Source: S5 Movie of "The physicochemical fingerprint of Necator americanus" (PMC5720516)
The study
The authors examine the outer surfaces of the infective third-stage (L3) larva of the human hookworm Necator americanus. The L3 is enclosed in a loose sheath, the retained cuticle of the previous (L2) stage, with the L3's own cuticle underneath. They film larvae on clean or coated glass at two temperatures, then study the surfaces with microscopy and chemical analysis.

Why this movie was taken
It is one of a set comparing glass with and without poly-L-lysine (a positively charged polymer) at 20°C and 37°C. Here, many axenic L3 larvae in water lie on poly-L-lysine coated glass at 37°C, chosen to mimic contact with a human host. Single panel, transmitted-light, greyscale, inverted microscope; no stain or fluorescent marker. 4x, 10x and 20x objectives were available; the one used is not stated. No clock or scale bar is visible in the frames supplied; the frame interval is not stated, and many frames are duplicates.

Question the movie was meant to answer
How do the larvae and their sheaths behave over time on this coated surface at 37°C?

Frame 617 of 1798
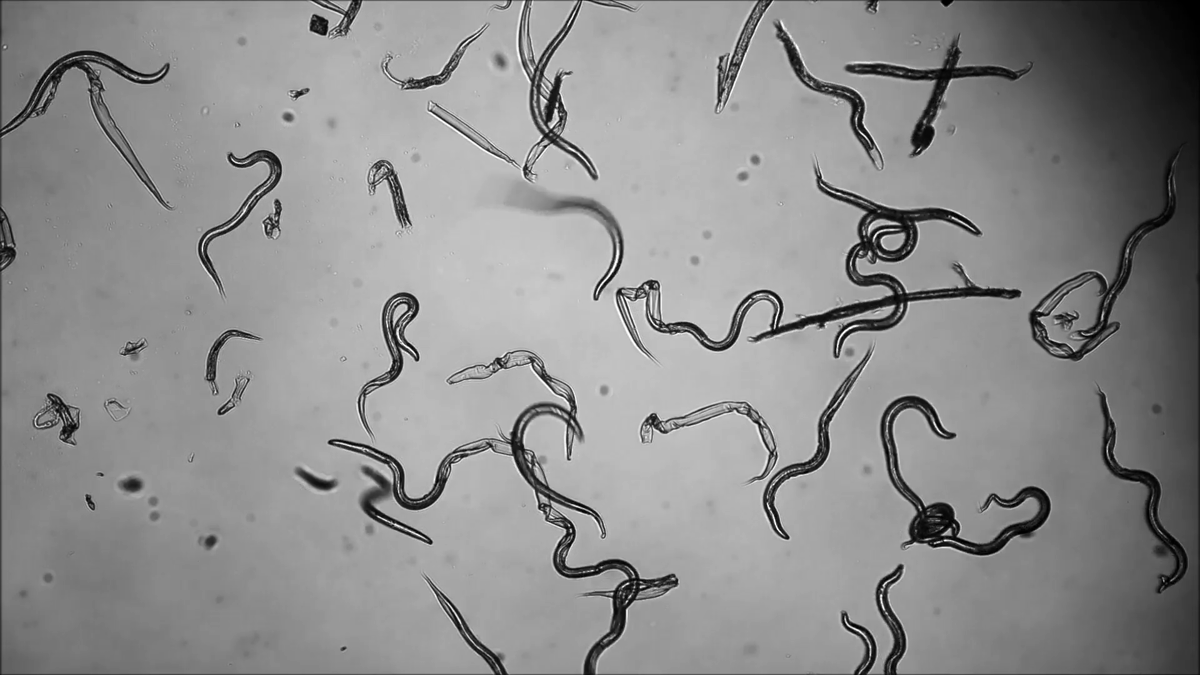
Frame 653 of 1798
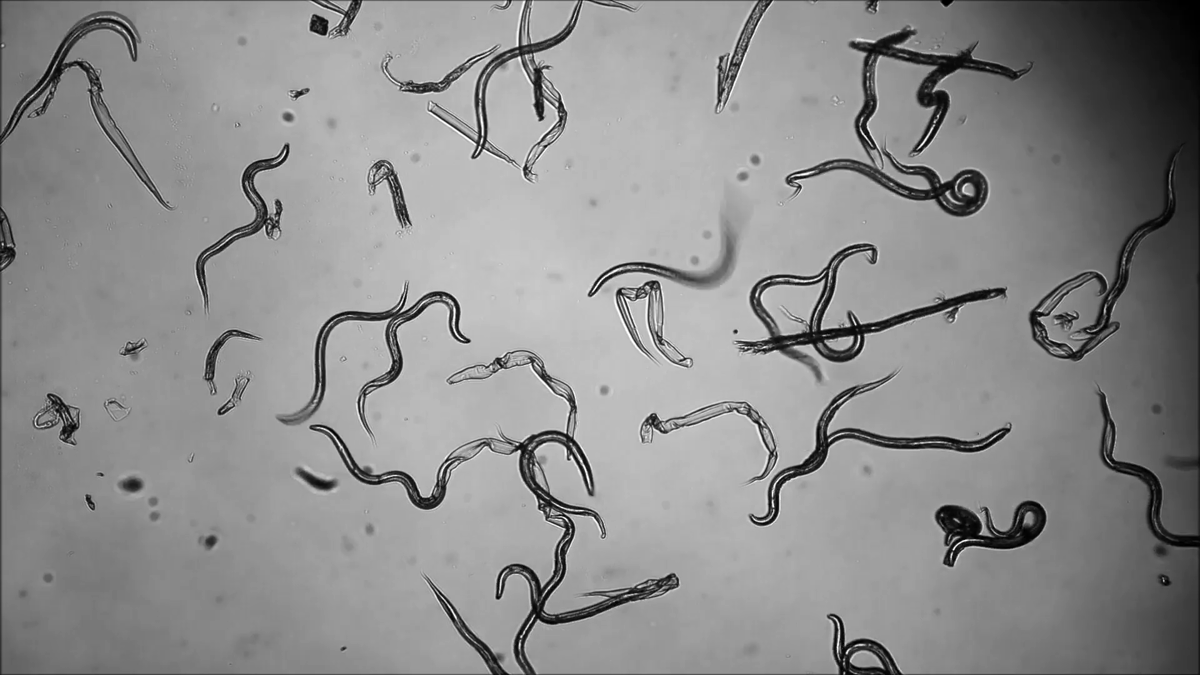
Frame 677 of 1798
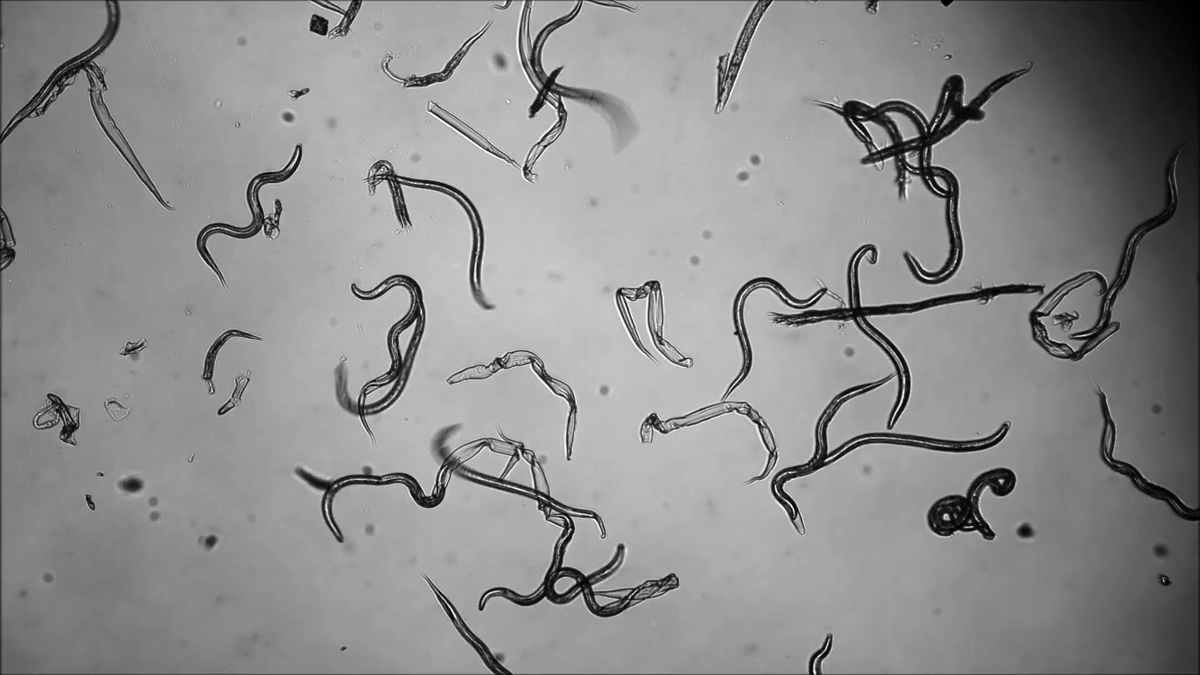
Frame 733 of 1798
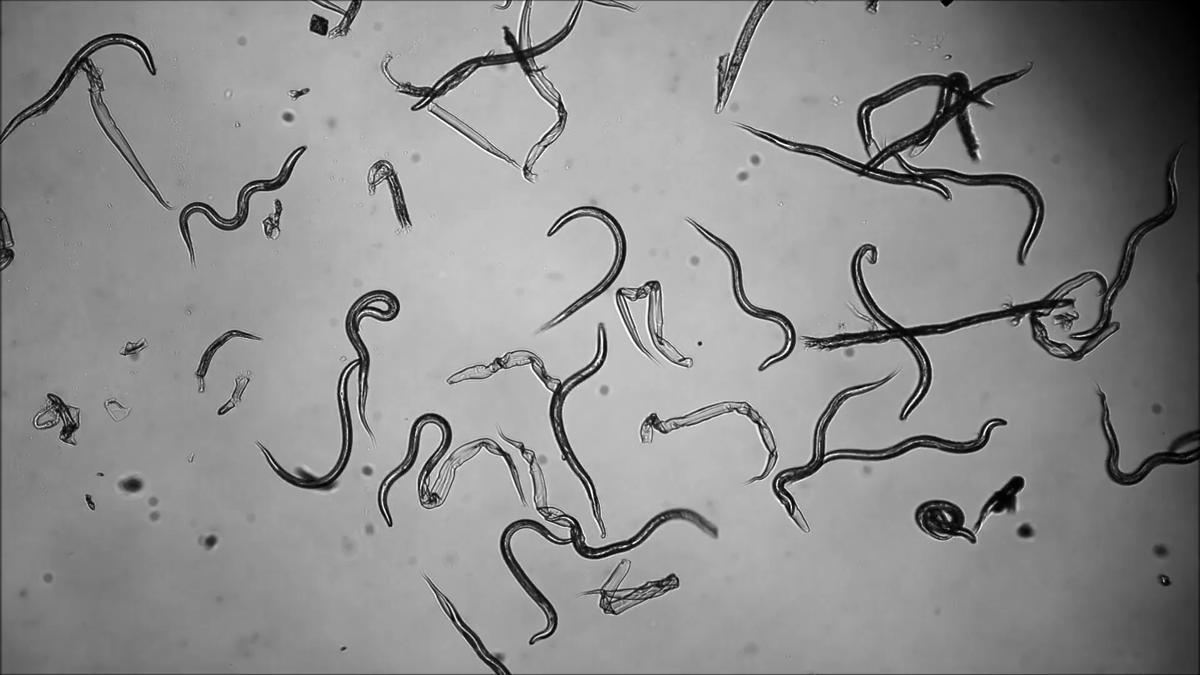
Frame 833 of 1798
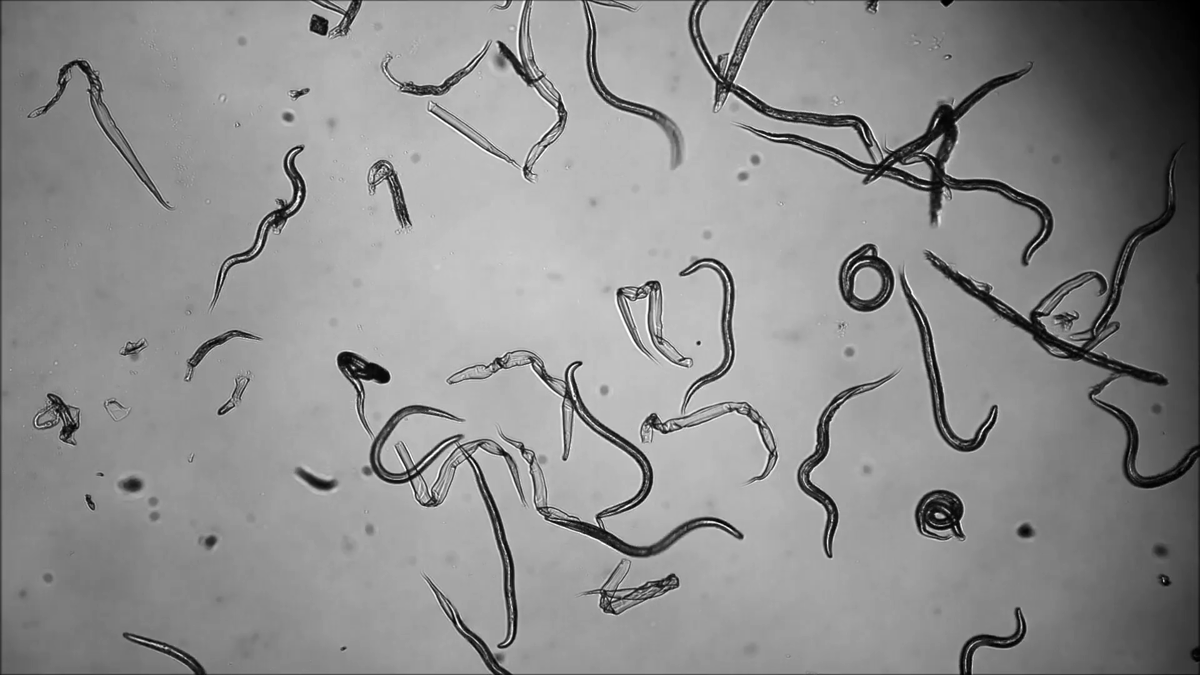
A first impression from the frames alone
An anchored, living larva never escapes: opening the front cap, not anchorage, may be the limiting step. Seen: the pointed sheath tip holds from about frame 653 to the end while the larva bends moderately. When its body draws back, a smooth, closed-looking clear cap shows at the front, and no exit follows. Larvae that did exit left squared or ragged open mouths at the free end of the tube. No sampled frame shows a cap breaking, and no shed cap is identifiable beside a mouth. The summary stresses that a held tail plus thrust lets the body slide out; this animal has the hold and some thrust but fails. Inference: the movie may mainly show exit from sheaths already opened at the front, with rupture as a separate gate (mechanical weakness, enzymes or earlier damage). Weaker thrust in this larva is the main alternative.

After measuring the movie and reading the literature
A tethered hookworm stays inside its closed sheath
One hookworm larva, held by the tail of its loose outer skin, kept moving but did not get out during the roughly 40 seconds filmed, and the front of that skin looked closed; the authors already describe piercing the front as a separate step, and one larva watched for 40 seconds cannot show that this step limits escape.

The test this idea needs is missing: front-cap state was not scorable before exit in 4 of the 5 exits I examined, and no rupture was resolved. So the movie cannot say whether opening the front limits escape. What follows is one larva.

An infective hookworm larva lives inside a loose, cast outer skin, the sheath. On poly-lysine glass at 37C the sheath sticks and many larvae crawl out. The first reader noticed one that did not, and suggested that opening the front, not holding the tail, may be limiting.

The observation holds for that larva. The tail tip of its sheath stays put (SD below 1 px; 321 of 333 frames matched after frame 800, only 29 of 62 before, because of overlap). It keeps moving. In 3 of 3 retractions a smooth, rounded, closed-looking cap is left in front, which the head refills without breaking through. It is inside at the last frame.

Fig S3 clocks this movie at about 30 frames/s, so it was watched for about 39 s, whereas the paper's 80% was counted after 30 min. 'Never escapes' is too strong. The front tip is also near-stationary late in the movie, so the cap may itself be stuck, though the front swung freely between frames 820 and 1190 without exit.

Evidence for a closed front as the obstacle is thin: 0 of 3 further sightings of tapered caps ended in exit while in view, and 1 exiting larva wore a sheath rim 3-4 s before it left. Against it: one vacated tube keeps a tapered tip; a loose larva with an open-looking front stayed in while in view, which fits the authors' stress on anchorage; and the close-up larva in S4 exits from a blunt sheath that looks closed in several frames. Its front is about 18 um wide before exit and the vacated mouth about 16-17 um, which could instead mean it was already open. The breach is not resolved; I leave this undecided. Weaker thrust was not measured and remains a rival.

The paper anticipates the core point: puncture of the anterior tip is its own stage, and anchorage plus activity permits exit. Fig S3 shows this larva still ensheathed at 30-54 s, without comment. Scoring cap state against later exit would be a sensible small experiment. Low interest.

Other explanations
1. Weak or intermittent thrust. FOR: long spells of slow bending and rest; inactive larvae at 20C in S3 do not exit in the frames viewed. AGAINST: the head repeatedly refills the cap. Thrust was not measured, so this cannot be separated from a tougher cap. Probability about 0.2.
2. Front of the sheath stuck to the glass as well as the tail. FOR: front tip near-stationary from about 1414; the S3 caption describes a larva held at head and tail. AGAINST: in frames 820-1190 the head end swings widely and still there is no exit; in S4 the front was also held on the glass at frames 13-103 and that larva still exited. Probability about 0.1.
3. The cap is already open, below resolution. AGAINST: rounded continuous outline in 3 of 3 bouts. Not excluded at this magnification. Probability about 0.05.
4. Tracking, identity, frame repeats or drift. Unlikely for frames 616-1798: continuous sampled sequence, drift 0. Identity before about 583 is not secure. Probability about 0.05.

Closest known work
Nearest: PMC5720516 (source, opened in part): the same movie and the same idea of a separate anterior puncture step. Left as new: only the description of one anchored larva that stayed behind a closed-looking cap for 39 s, and the untested question whether cap state predicts exit. PMC10676818 (opened around 'sheath'): reviews N. americanus penetrating skin while leaving its sheath, sheaths remaining on the skin; no cap-opening step in those passages. PMC10679320 (opened around 'sheath'/'refractile'): H. contortus exsheathment triggered by CO2 and heat; no cap mechanics in those passages. PMC9264692 (opened, searched for 'sheath'): no match. PMC9406637 and PMC4506970 (listings only, not opened): H. contortus exsheathment secretome, and inhibition of exsheathment by plant phenolics. From general knowledge, not tested here: trichostrongylid exsheathment is classically described as opening of an anterior cap at a refractile ring, so a front-opening gate is not a new idea.

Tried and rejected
Looked for a cap breaking or a shed cap in S4 between frames 99 and 187: the head passes out of the crop or out of focus at 119-143 and no separate cap piece is seen, so this is inconclusive, not negative. Looked for closed caps on exiting S5 larvae before exit: a rim could be seen in 1 of 4, the rest could not be scored. Frame-difference screening showed no frozen stretch at every-third-frame sampling. S1: the six frames viewed show unanchored larvae. Literature searches returned no paper on cap rupture as a gate in Necator; they cover titles and abstracts of openly licensed papers only, so older work is not covered.

